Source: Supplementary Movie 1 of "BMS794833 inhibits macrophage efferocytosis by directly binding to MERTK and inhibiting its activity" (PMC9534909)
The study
The authors set up a live-imaging assay in which macrophages derived from human monocyte lines (THP-1, U-937) are given dying Jurkat cells, to follow efferocytosis (uptake of dead cells) over time and to test inhibitors of the receptor kinase MERTK.

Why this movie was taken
It is the condition without macrophages. Jurkat cells (human T-cell line) were treated with 50 µM cisplatin for 2 days to make them nonviable, stained with pHrodo Red succinimidyl ester, and filmed alone. The grey image is bright field; any red would be pHrodo, which is colourless at neutral pH and fluoresces red at about pH 5–6. Single field, Operetta CLS imager, 96-well plates, 1-h intervals for 24 h according to the legend; the file has 26 frames, so the exact time of each frame is uncertain. There is no printed clock or scale bar. The movie was identified from its caption and file order.

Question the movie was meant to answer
When stained nonviable Jurkat cells are kept without macrophages, does their red pHrodo signal change over a day, and what do the cells do in the field?

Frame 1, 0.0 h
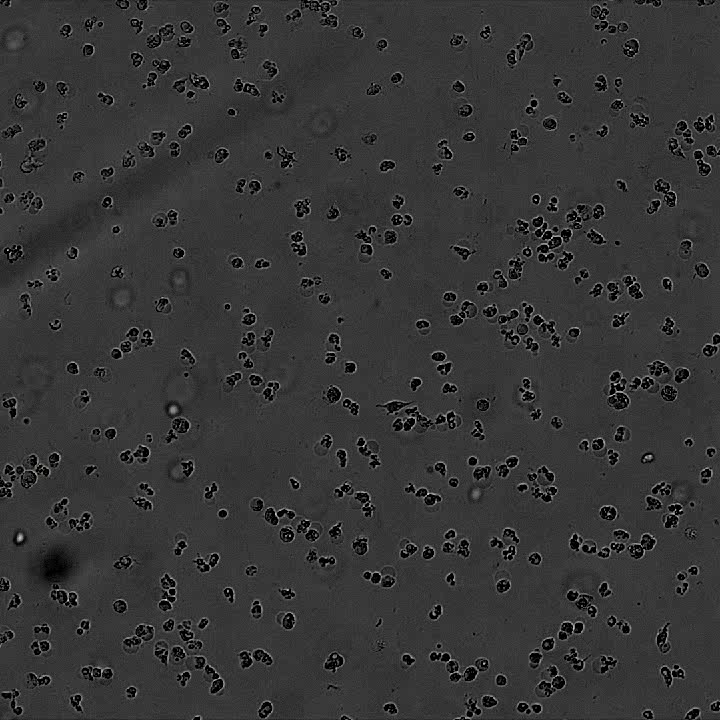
These are dying human T cells with no phagocyte to clear them. Cisplatin crosslinks DNA, and damage left unrepaired normally drives a cell into mitochondrial, caspase-dependent apoptosis. In other work, caspases activate ROCK1, whose actomyosin contraction makes the cell bleb and fragment, and they trigger scrambling that exposes phosphatidylserine. Gas6 or protein S can bridge that lipid to MERTK on a macrophage, which engulfs the corpse and acidifies it in a phagolysosome. pHrodo, coupled by its succinimidyl ester to amines on the Jurkat proteins, would report that last step. Here the step is missing, so the movie tests whether corpses acidify enough by themselves to make the dye fluoresce.

Death is already well advanced. Many cells have broken into tight clusters of small, dense lobes, as expected of apoptotic bodies, while others remain round and granular. Some dense remnants sit beside or inside a pale, thin-walled balloon, probably membrane swollen as the cell loses osmotic control, a sign of secondary necrosis. A few corpses are spiky or drawn out; shape alone cannot tell us whether any cell is still alive. No pHrodo signal is visible, consistent with the dye sitting near neutral pH, although weak fluorescence could fall below the display threshold.

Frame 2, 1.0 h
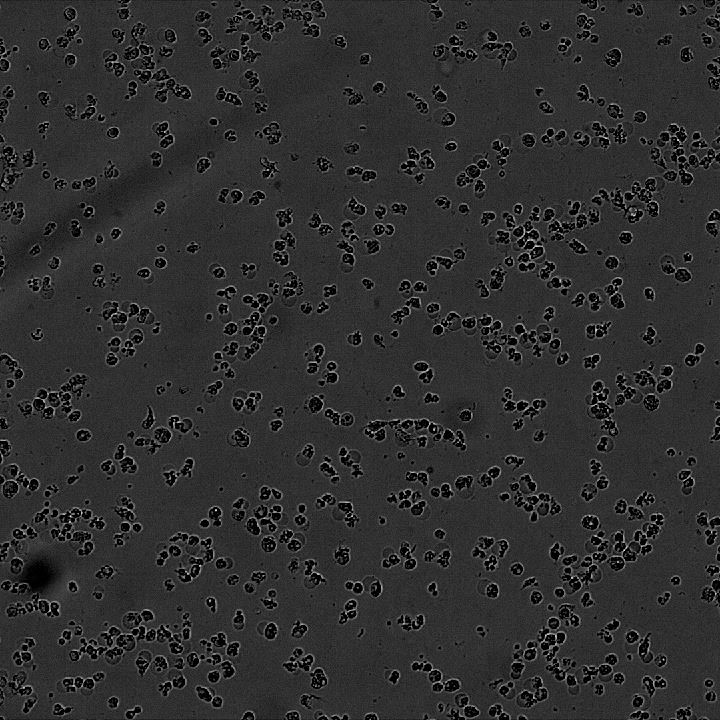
The dead cells are mainly settling. The field holds many more corpses than an hour ago, and the blurred bodies that hung out of focus have largely gone, so cells still suspended at the start have probably sunk onto the well floor. Division cannot explain such a rise in one hour, since a Jurkat cell cycle takes about a day or more. Continued fragmentation may add some of the small particles, but many arrivals are whole, lobed or ballooned corpses.

Several recognisable corpses, including a spiky one and one with a pale balloon, keep their form after allowing for a shared small shift of the field, so they show little further collapse. Arrivals have filled out loose chains and clumps; gentle convection could gather them, and sticky exposed membrane or leaked DNA could hold them together. Contact alone has not turned on pHrodo: no red is visible, consistent with corpses that remain too near neutral to light the dye.

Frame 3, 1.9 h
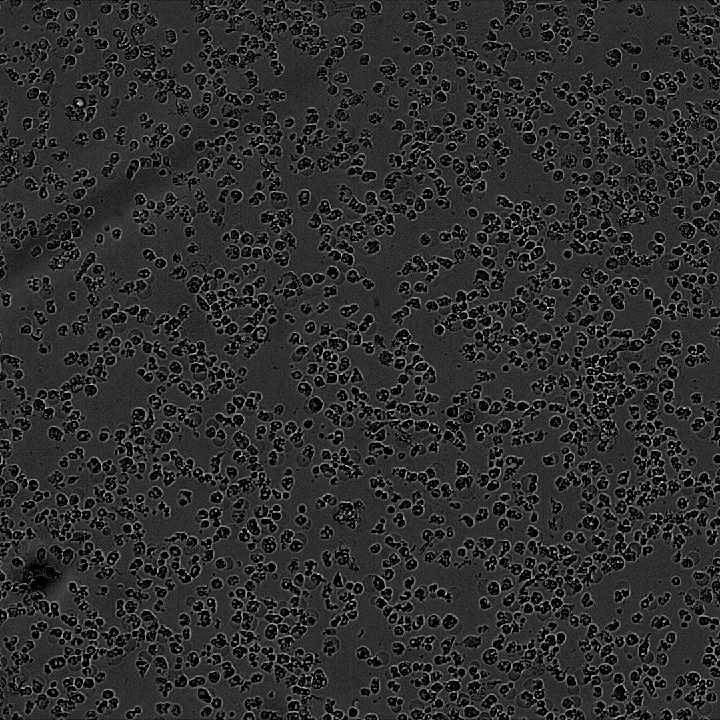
The dead cells are still raining onto the well floor, faster than before: the field now holds roughly twice as many corpses or more. Many residents can be found again in the same places, including large granular corpses, so most newcomers landed among them rather than the layer being swept in sideways. My earlier reading that the suspended cells had probably sunk was premature; many must have remained above the focal plane.

Intact cells usually sink through a few millimetres of medium within about an hour, so such late arrival suggests slow settlers. Leaky, swollen corpses that have lost dense cytoplasm would sink slowly, and convection as the plate warms could also keep them suspended.

Resident corpses largely keep their lobes and granules, so little further breakdown is visible. Crowding has brought many into contact, yet no pHrodo signal appears: packing corpses together has not detectably acidified them.

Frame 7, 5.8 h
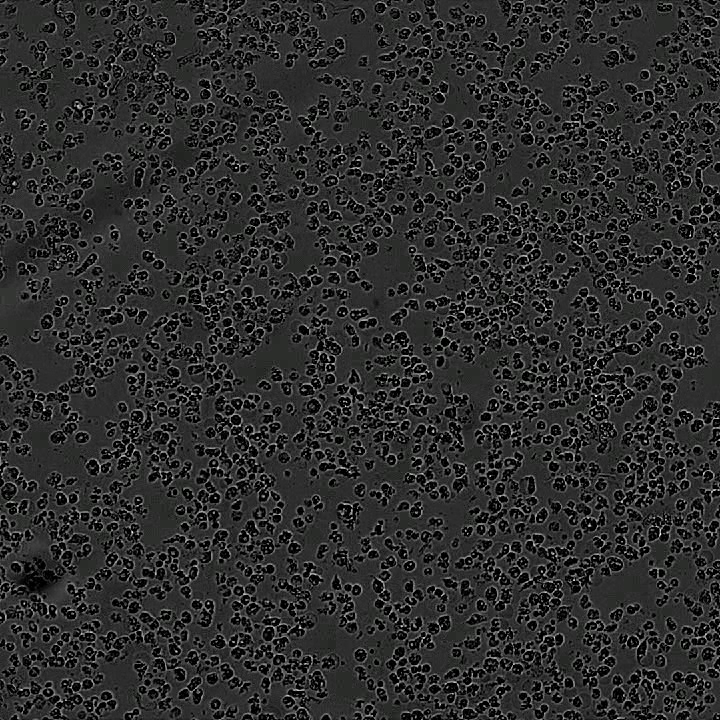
The corpse layer has stopped filling. After the surge before 1.9 h the number of bodies on the floor rose by only about another tenth, mostly by 3.8 h, and has been nearly level since, so the supply of suspended whole corpses is essentially spent. Small material is more prominent, with specks and short fragments now scattered between whole corpses. Sinking speed scales roughly with the square of size, so small apoptotic bodies should land last; resident corpses shedding pieces could also contribute, and hourly frames cannot separate the two.

Meanwhile the bodies already down are reshuffled. Some large or drawn-out corpses keep their place and form through the interval, but only about a quarter of the corpses at 1.9 h can still be recognised in place at 5.8 h. The rest have turned, slid, been covered or been replaced by a neighbour. The stirring eases with time: fewer than half are recognisable over the first hour and about three-quarters over the last. Loosely lying corpses nudged by late arrivals or convection could do this; nothing shows directed crawling or spreading. Fewer pale balloons stand out, perhaps because these fragile membranes have burst or collapsed, though crowding and stronger image compression, which erases faint detail, could hide them.

Still no pHrodo signal is evident. Corpses that leak would equilibrate with the buffered medium, and without a phagocyte's proton-pumping V-ATPase nothing here should drive them to pH 5–6.

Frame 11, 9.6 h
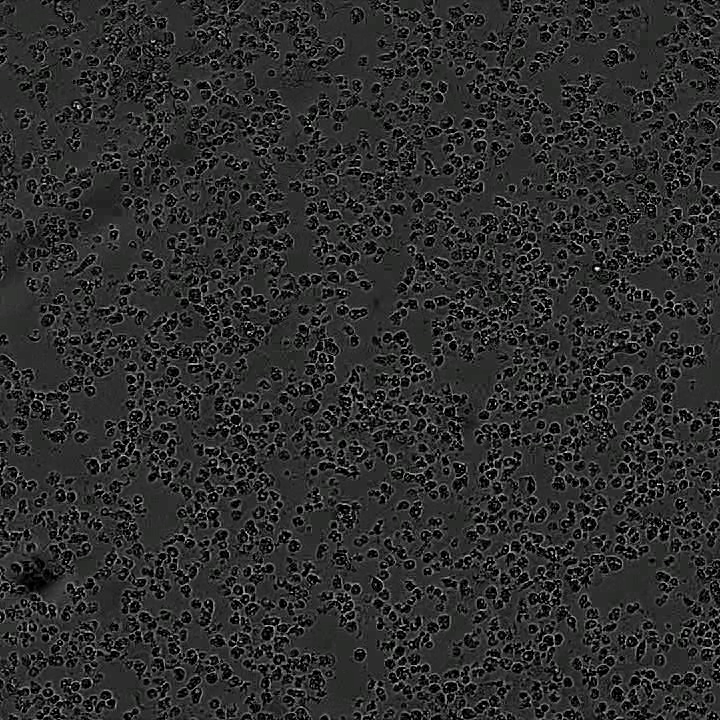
The corpse layer is locking into place. The number of bodies on the floor has not risen since 5.8 h, and the share of corpses recognisable in the same spot from one hour to the next climbs from about three-quarters to about 95%. Many residents can be followed through the interval, including a short row of touching corpses and a drawn-out one within a clump. Once nothing new lands and warming currents die down, loosely lying bodies should come to rest, and sticky exposed membrane or leaked DNA could help hold them; these causes are guesses. The remaining small shifts alter contacts and the edges of some gaps, but no cell shows sustained crawling or spreading, and nothing here requires living motility. Image compression carries unchanged patches forward, so it may exaggerate the stillness somewhat.

Corpse rims look fainter, and fine material lies between some bodies. Leakage of cytoplasmic protein would lower their refractive index and soften their outlines, but a slight focus change or compression would look similar, so progressive lysis remains a guess.

A bright speck appears beside one cluster by 8.6 h and shifts slightly by 9.6 h. It is colourless, so it is more likely a refractile particle than acidified pHrodo. The dye remains visibly silent, even after hours of close contact.

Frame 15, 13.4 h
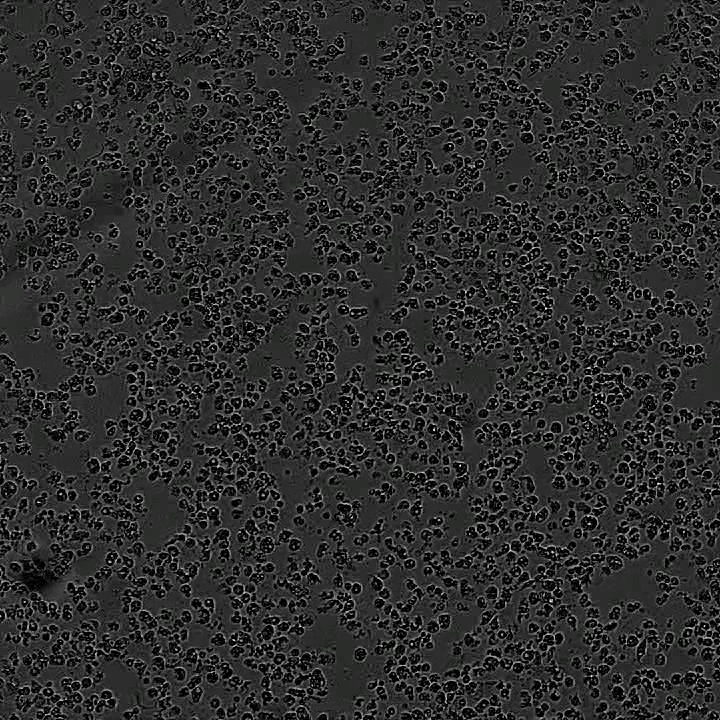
The corpse layer has become essentially static. The short row of touching corpses, the rosette-like cluster near it and many large granular bodies can be followed from hour to hour in nearly the same arrangement, once small shared shifts of the field are allowed for. The number of bodies does not clearly rise, as expected with settling long over and little left in suspension.

Blebbing and crawling both need ATP-driven actomyosin, and neither is evident, as expected of cells whose energy supply has failed, though hourly frames would miss brief movements. Corpses also persist as recognisable bodies: without phagocytes, no wholesale clearance or dissolution is visible. Rims do not fade steadily, which weakens my earlier suggestion of progressive lysis, though slow leakage could continue unseen.

The bright speck is gone by 11.5 h while its neighbours stay put, so it was probably a loose particle. pHrodo remains visibly silent: ageing and prolonged contact have not detectably acidified the corpses.

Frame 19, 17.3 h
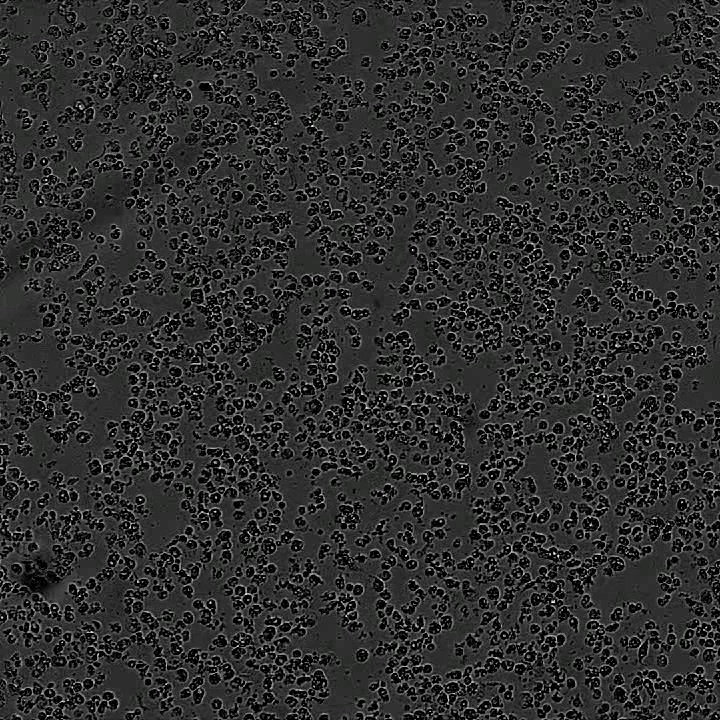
The dead cells stay essentially inert over these four hours. The short row of touching corpses, the trio-like cluster beside it and the large granular bodies keep their places and outlines, apart from small shared shifts of the field, and no blebbing or sustained crawling appears. Nor does the layer visibly thicken, so there is no sign of surviving Jurkat cells growing out after cisplatin, although a few slow or arrested survivors could go unnoticed.

The visible change is in the debris: discrete fine specks now dot open gaps between corpses. The same gaps held fewer in equally sharp frames during the first five hours, so sharper focus alone does not explain them. Very small apoptotic bodies landing last, or pieces shed by the corpses, could both supply them, and compression that hides faint detail prevents dating their arrival exactly.

The whole corpses nonetheless keep their shape. Endogenous transglutaminase 2 in living Jurkat cells crosslinks at least one protein [PMC3859493]; wider crosslinking during death could help corpses hold together, but the movie cannot test it.

No pHrodo signal is visible. Dead cells should make little lactate, and the buffered medium would absorb it, so neither the corpses nor their surroundings show detectable acidification.

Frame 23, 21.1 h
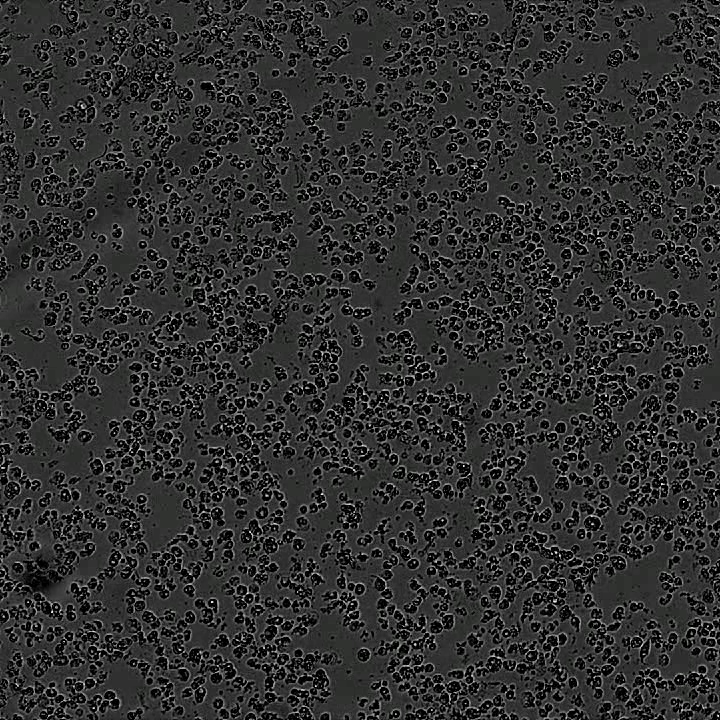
The dead cells remain essentially unchanged: the row of touching corpses, its neighbouring trio and the large granular bodies keep their arrangement, apart from small shared shifts of the field. A few pale, ghost-like remnants also persist among the denser bodies. They are probably corpses that have lost most of their cytoplasm, although compression can leave similar faint texture; they neither disperse nor visibly multiply here. Fine specks still dot the gaps, with no convincing sign of continued shedding.

pHrodo stays visibly silent. Even lysosomes left inside a dead Jurkat cell would lose their proton gradient once ATP for the V-ATPase runs out, so labelled proteins there should not stay acidic either. In the companion movie of nonviable Jurkat cells given THP-1 macrophages, pHrodo signal appears within the first hour and spreads over about an eighth of the field by the end. The staining can therefore respond, and this well supports reading that signal as acidification after uptake rather than ageing of the corpses. What remains untested is this particular well: exposing these same corpses to acidic buffer would show that they carry enough responsive dye.

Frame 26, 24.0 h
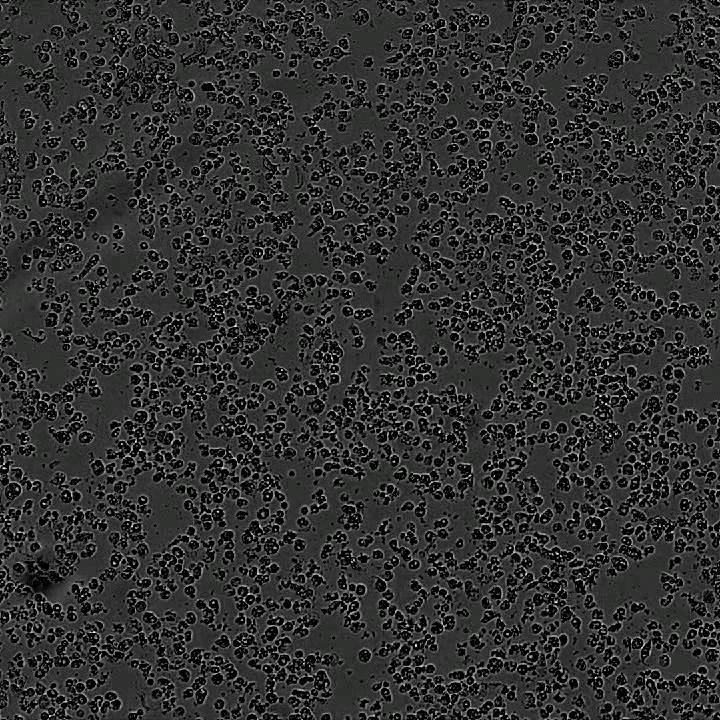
The dead cells end the day as an inert layer: the row of touching corpses, the drawn-out body in its clump and the pale ghost-like remnant near the row all persist, and the layer neither thickens nor thins. The final image is a near-copy of the one before it, so its stillness adds no evidence, but the preceding images show the same. The main visible change over the day was therefore settling, steep in the first two hours and essentially finished by about 4 h; the bodies then jostled less and less until they lay still by about 10 h. Whatever proteases and nucleases remain active in these corpses, they have not visibly dismantled them, so any extensive disappearance of corpses in macrophage wells would be hard to blame on self-digestion.

pHrodo stays visibly silent to the end, as expected without a compartment that pumps protons. This control rules out visible spontaneous brightening, but it cannot by itself exclude acidification of the medium by metabolically active macrophages. In the companion THP-1 movie, many free corpses lying beside the macrophages stay dark while signal gathers in and around macrophages, which argues against acidified medium as the cause. Loss of the signal when uptake or the V-ATPase is blocked would point more firmly to phagosomes.

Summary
Cisplatin damages DNA and normally drives Jurkat cells into caspase-dependent apoptosis. Macrophages would recognise such corpses, partly through phosphatidylserine bridged to MERTK, engulf them and acidify them with the V-ATPase, lighting pHrodo. This control removes the phagocyte.

At 0.0 h death was already advanced: many cells were lobed clusters, some with pale balloons that suggest loss of osmotic control. The main event was settling. The number of bodies on the well floor rose roughly three- to fourfold by 1.9 h, by only about another tenth by 3.8 h, and then stayed nearly level. Most resident corpses could be found again as the surge landed among them, so arrival from suspension explains the rise better than division. The full layer then jostled: only about a quarter of the corpses at 1.9 h were recognisable in place at 5.8 h, but about 95% held still from hour to hour by 9.6 h. From then until 24.0 h the corpses persisted in nearly the same arrangement, with only small shifts and no evident blebbing, sustained crawling or outgrowth. Fine debris accumulated between them, by late settling, shedding or both. pHrodo stayed visibly silent, consistent with corpses that cannot maintain an acidic compartment once their ATP is gone.

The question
Without macrophages, the stained dead Jurkat cells showed no visible rise in pHrodo signal over the day. They settled, crowded together, jostled for some hours and then lay still as recognisable corpses. The 0.0, 1.0 and 1.9 h frames show the settling, 1.9 to 9.6 h the jostling dying away, and 9.6, 17.3 and 24.0 h the inert layer; none shows pHrodo signal. The last image nearly repeats the one before, so the record is effectively 25 hourly images. The movie answers clearly for visible brightening and cell behaviour. For pHrodo itself, the companion movie with THP-1 macrophages and nonviable Jurkat cells shows that such stained corpses can light up, from almost none to about an eighth of the field, while many free corpses there stay dark. Together they support acidification after uptake. Weak fluorescence here could still lie below the display threshold, and no acid-treated sample proves the dye responsive in this well.

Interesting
Corpses reached the well floor over about two hours here, and mostly within the first hour in the companion THP-1 well. Macrophages might therefore meet them gradually, so the earliest uptake kinetics could partly reflect delivery. The settling is clear; its effect on uptake is a guess. Gently centrifuging the plate before imaging, or counting corpses through the well depth, would test it.

Pale balloons beside dense lobes were common at first and less obvious later. They probably mark secondary necrosis, and some may have burst, though crowding and image compression could hide them. A membrane-impermeant DNA dye with annexin V would show when membranes fail; deleting NINJ1, which drives rupture of apoptotic macrophages and their apoptotic bodies [PMC12401683], would test whether balloons then persist.

Corpses kept their form for a day without visible wholesale self-digestion. Form is not integrity: apoptotic bodies in culture are reported to be stable for only about 3–6 hours [PMC12401683]. Crosslinked protein could hold leaky corpses together; the persistence is clear, the mechanism speculative. Transglutaminase inhibition before death, with LDH release and corpse size followed over time, would test this and reveal leakage that bright field misses.

